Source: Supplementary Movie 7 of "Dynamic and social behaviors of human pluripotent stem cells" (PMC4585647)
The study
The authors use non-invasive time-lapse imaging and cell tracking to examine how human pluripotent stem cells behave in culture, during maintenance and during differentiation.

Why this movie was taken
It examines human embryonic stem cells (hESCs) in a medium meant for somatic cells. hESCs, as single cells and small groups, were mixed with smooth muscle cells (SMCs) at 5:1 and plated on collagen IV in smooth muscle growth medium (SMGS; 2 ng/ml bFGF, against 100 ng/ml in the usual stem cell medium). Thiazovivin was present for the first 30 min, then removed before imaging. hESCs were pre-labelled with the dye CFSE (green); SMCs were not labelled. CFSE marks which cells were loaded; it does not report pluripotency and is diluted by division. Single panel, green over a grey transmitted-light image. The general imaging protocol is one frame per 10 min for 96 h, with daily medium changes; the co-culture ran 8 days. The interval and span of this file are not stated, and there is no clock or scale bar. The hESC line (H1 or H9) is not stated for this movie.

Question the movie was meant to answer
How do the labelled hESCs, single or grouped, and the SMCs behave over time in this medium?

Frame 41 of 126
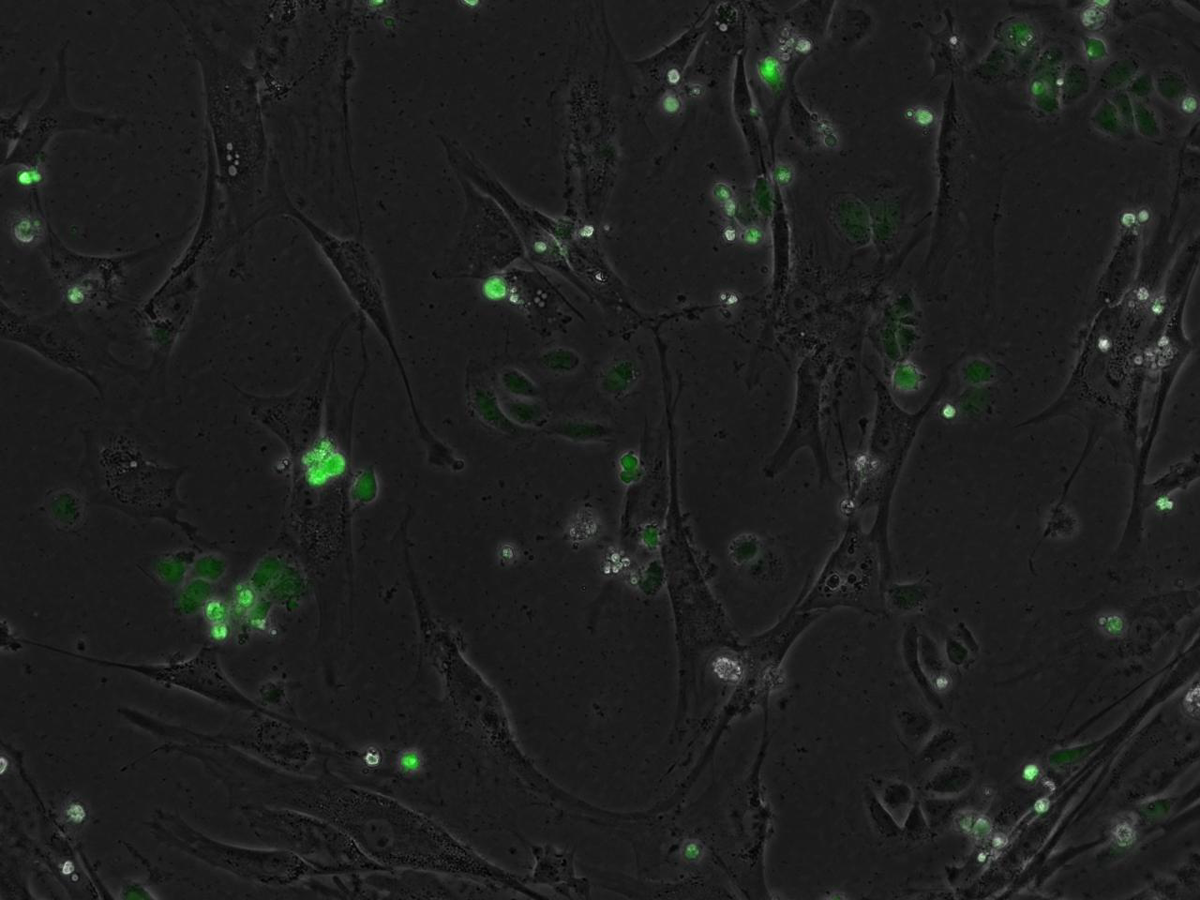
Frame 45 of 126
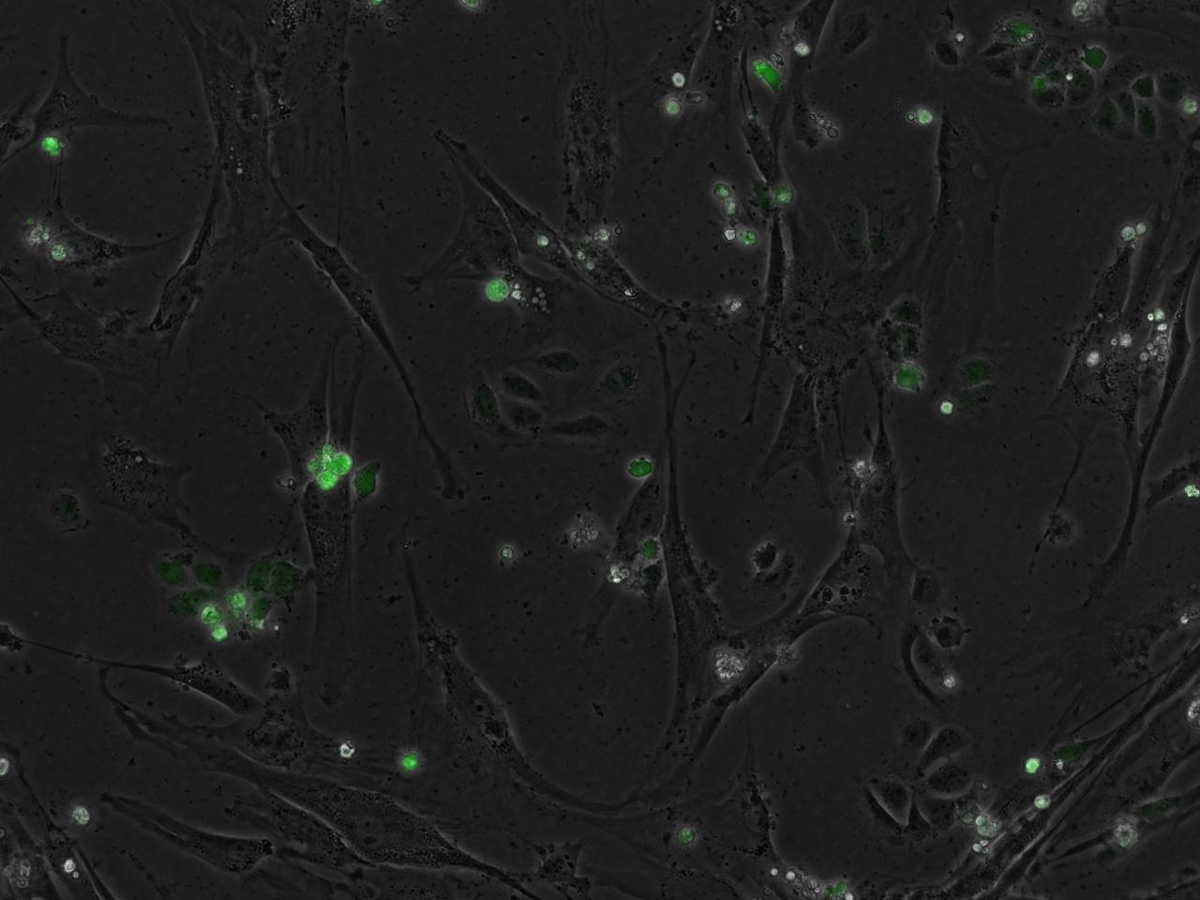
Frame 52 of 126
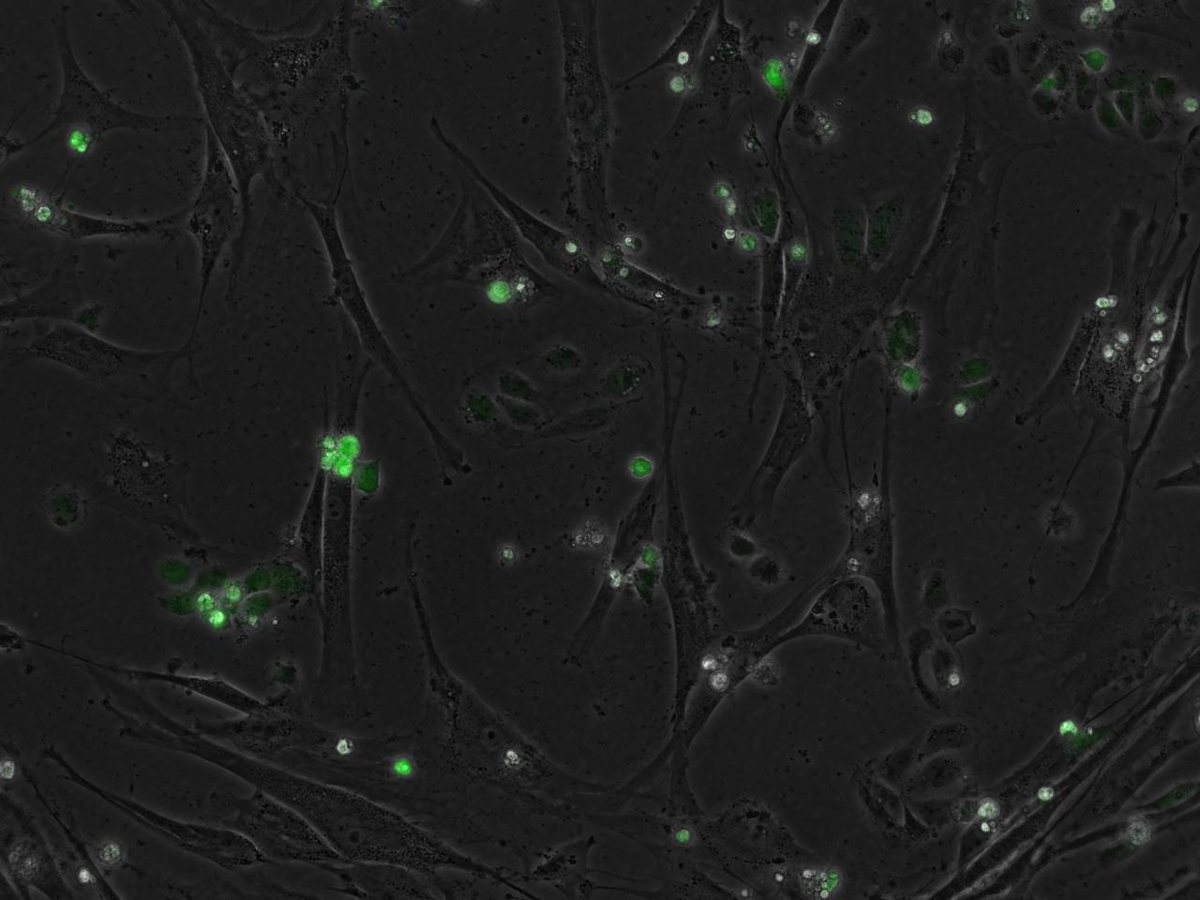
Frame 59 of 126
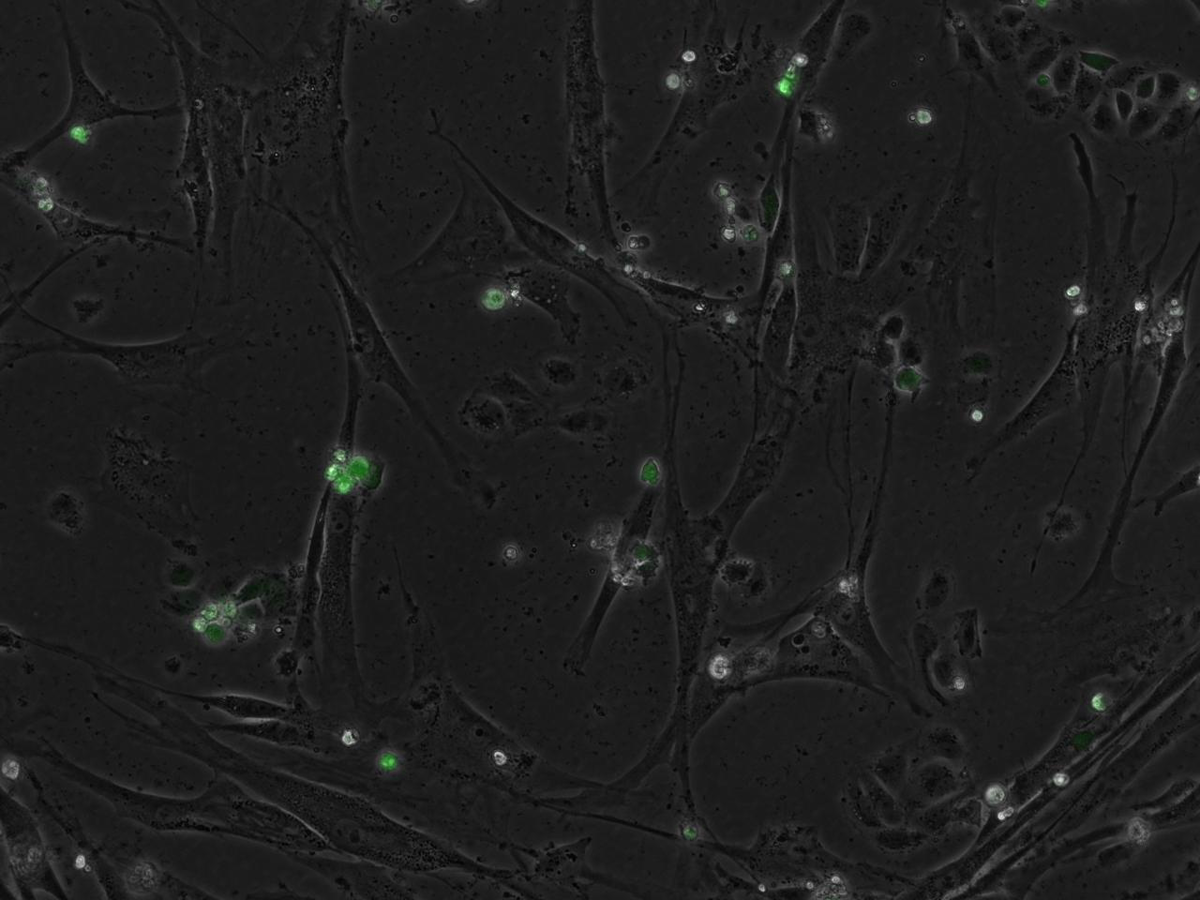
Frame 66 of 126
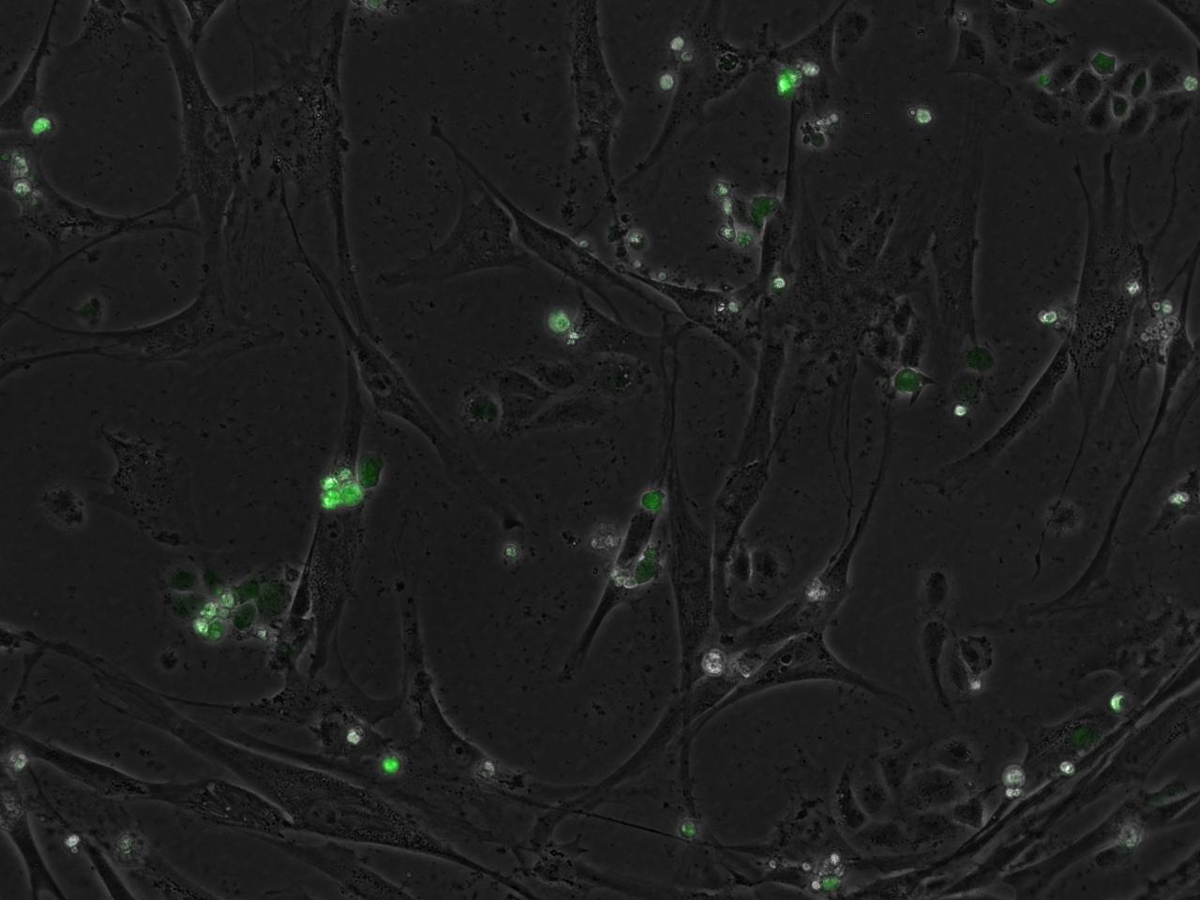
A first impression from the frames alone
Sphere on an SMC loses CFSE gradually while keeping its round outline and gaining a pale surround. Seen: the sphere is strongly labelled around frames 18-41, fades progressively, shows as a dim ring inside a pale wider halo at about 74-79, and is a pale granular remnant by 83-90. The cluster on a nearby SMC, also rounded and imaged in the same frames, stays much brighter, so field-wide dimming alone does not explain it. The loss is slower than the sudden rupture seen near frame 15. Established: fluorescein-type fluorescence falls in acidic compartments. Inference: engulfment and acidification or digestion by the SMC is possible. Slow leakage with swelling (secondary necrosis) fits about equally well.

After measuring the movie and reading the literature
Dying stem cell fades while riding muscle cell
One dye-loaded stem cell that had already rounded up and shed fragments lost its green dye gradually over many hours while carried by a muscle cell and ended as a grainy remnant, but a living neighbour faded too, so the movie does not show that the muscle cell digested it.

No test here can separate digestion from leakage: that needs a viability dye, a pH-insensitive second label and an SMC membrane marker. The cause is therefore untested, and what follows concerns one sphere.

The object is real. A round, dye-loaded human embryonic stem cell sits on the edge of a small smooth muscle cell and is carried with it. In the first ten frames it blebs and sheds green fragments; by frame 14 it is a smooth sphere. It was probably already dying when filming began.

Its green signal falls to 9% between frames 41 and 90. The field flickers, so I compared it with other objects in the same frames. The ratio to the bright cluster falls smoothly from 0.44 to 0.051 between frames 17 and 85. It fades faster than 3 of 4 single references, 13-fold against the bottom body. The fourth goes the other way: a spread, apparently living stem cell fades about as much, the ratio moving only from 2.17 to 1.78. The attached group below fades faster still. Losing green is thus not peculiar to a cell on a muscle cell.

Two parts of the first reading need changing. The fade does not begin at frame 41; its rate relative to the cluster is nearly the same in frames 15-40 and 41-78. The wider pale surround appears only after frame 77, except for one stray reading at frame 37. The dye loss seems to accelerate then, but I do not claim this: the whole field dims at that time, and the living reference drops about 4-fold against 3-fold for the sphere. The change of shape, from smooth sphere to granular residue, is clear. Colour compression prevents the green from telling whether the surround belongs to the stem cell or the muscle cell.

I favour a dead cell stuck to the muscle cell that loses dye slowly and collapses late (about 0.55, inferred). Before frame 73 it projects over bare substrate with no enclosing membrane resolved, and one granular remnant forms without muscle cells in movie 3a. Engulfment remains possible (about 0.25): the residue stays with the muscle cell to frame 126, and smooth muscle cells do engulf and acidify CFSE-labelled dead cells (PMC3485219).

The paper reports poor survival of single stem cells and shows this field in Fig. 5a-b without comment on this sphere. No other opened movie tests the dye. This is a single, ordinary example with an unresolved cause.

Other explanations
1. Engulfment by the SMC with acid quenching or digestion of CFSE (about 0.25). For: faster fade than 3 of 4 references; carried with the SMC for 100+ frames; the late surround looks continuous with the SMC margin and the residue stays with it; SMCs can engulf CFSE-labelled cells and acidify phagosomes (PMC3485219). Against: the fade predates the wider surround; no resolved enclosing membrane; a spread living hESC fades similarly; after frame 85 the residue holds roughly 4-8% of cluster signal rather than vanishing (zero at 106 is field-wide dimming). A corpse lysing inside a phagosome cannot be excluded.
2. Display or bleaching alone (about 0.15). For: strong flicker, display floor, all cells dim, living cell fades as much. Against: 13-fold fall relative to the bottom body in the same frames, and the change in shape.
3. A living rounded cell losing dye by division or efflux (about 0.05). Against: no division in the frames viewed; ends as a granular remnant.

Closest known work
Nearest: PMC3485219 (opened): an SMC line engulfs CFSE-labelled aged red blood cells and the phagosomes acidify (LysoTracker) and reach lysosomes. Same: SMCs with CFSE-labelled dead-cell cargo. Differs: enclosure and acidity demonstrated, cargo not hESCs, and no slow single-corpse CFSE time course in the passages read. What is left as new here is one unlabelled-mechanism example with an hESC.
PMC5253725 (opened): apoptotic cells lose a soluble probe at secondary necrosis, 45 min-3 h after caspase activation; the release is sudden, unlike the slow fade here.
PMC11024195 (opened): pH-sensitive eGFP in corpses is quenched after efferocytosis and needs a stable second fluorophore to interpret; different phagocytes.
PMC12428674 (opened): review of mural-cell efferocytosis, distant.
Opening lines only: PMC6414319 (dynamic and apoptotic blebbing of freshly plated hESCs), PMC4110749 (time-lapse of hESC loss), PMC3442097 (killed cells lose CFSE but keep a membrane dye).

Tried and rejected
Fade starting at frame 41: rejected. A sphere-specific fast dye loss at 78-86: seen against the cluster but withdrawn, because the field dims then and the living reference falls more. Swelling of the green volume: not demonstrable. Automatic tracking of all frame-41 bright objects: many tracks merged or were lost, so four hand-picked references were used. Pale body at (60,480) as another dead ghost: rejected, an attached cell that rounds up and respreads. Bottom sphere as a second slow fader: rejected, it keeps its signal and vanishes between 102 and 103. Movie 12 as a CFSE control: too short. Other members of the bright cluster turn small and granular at different times, seen by eye, not counted.

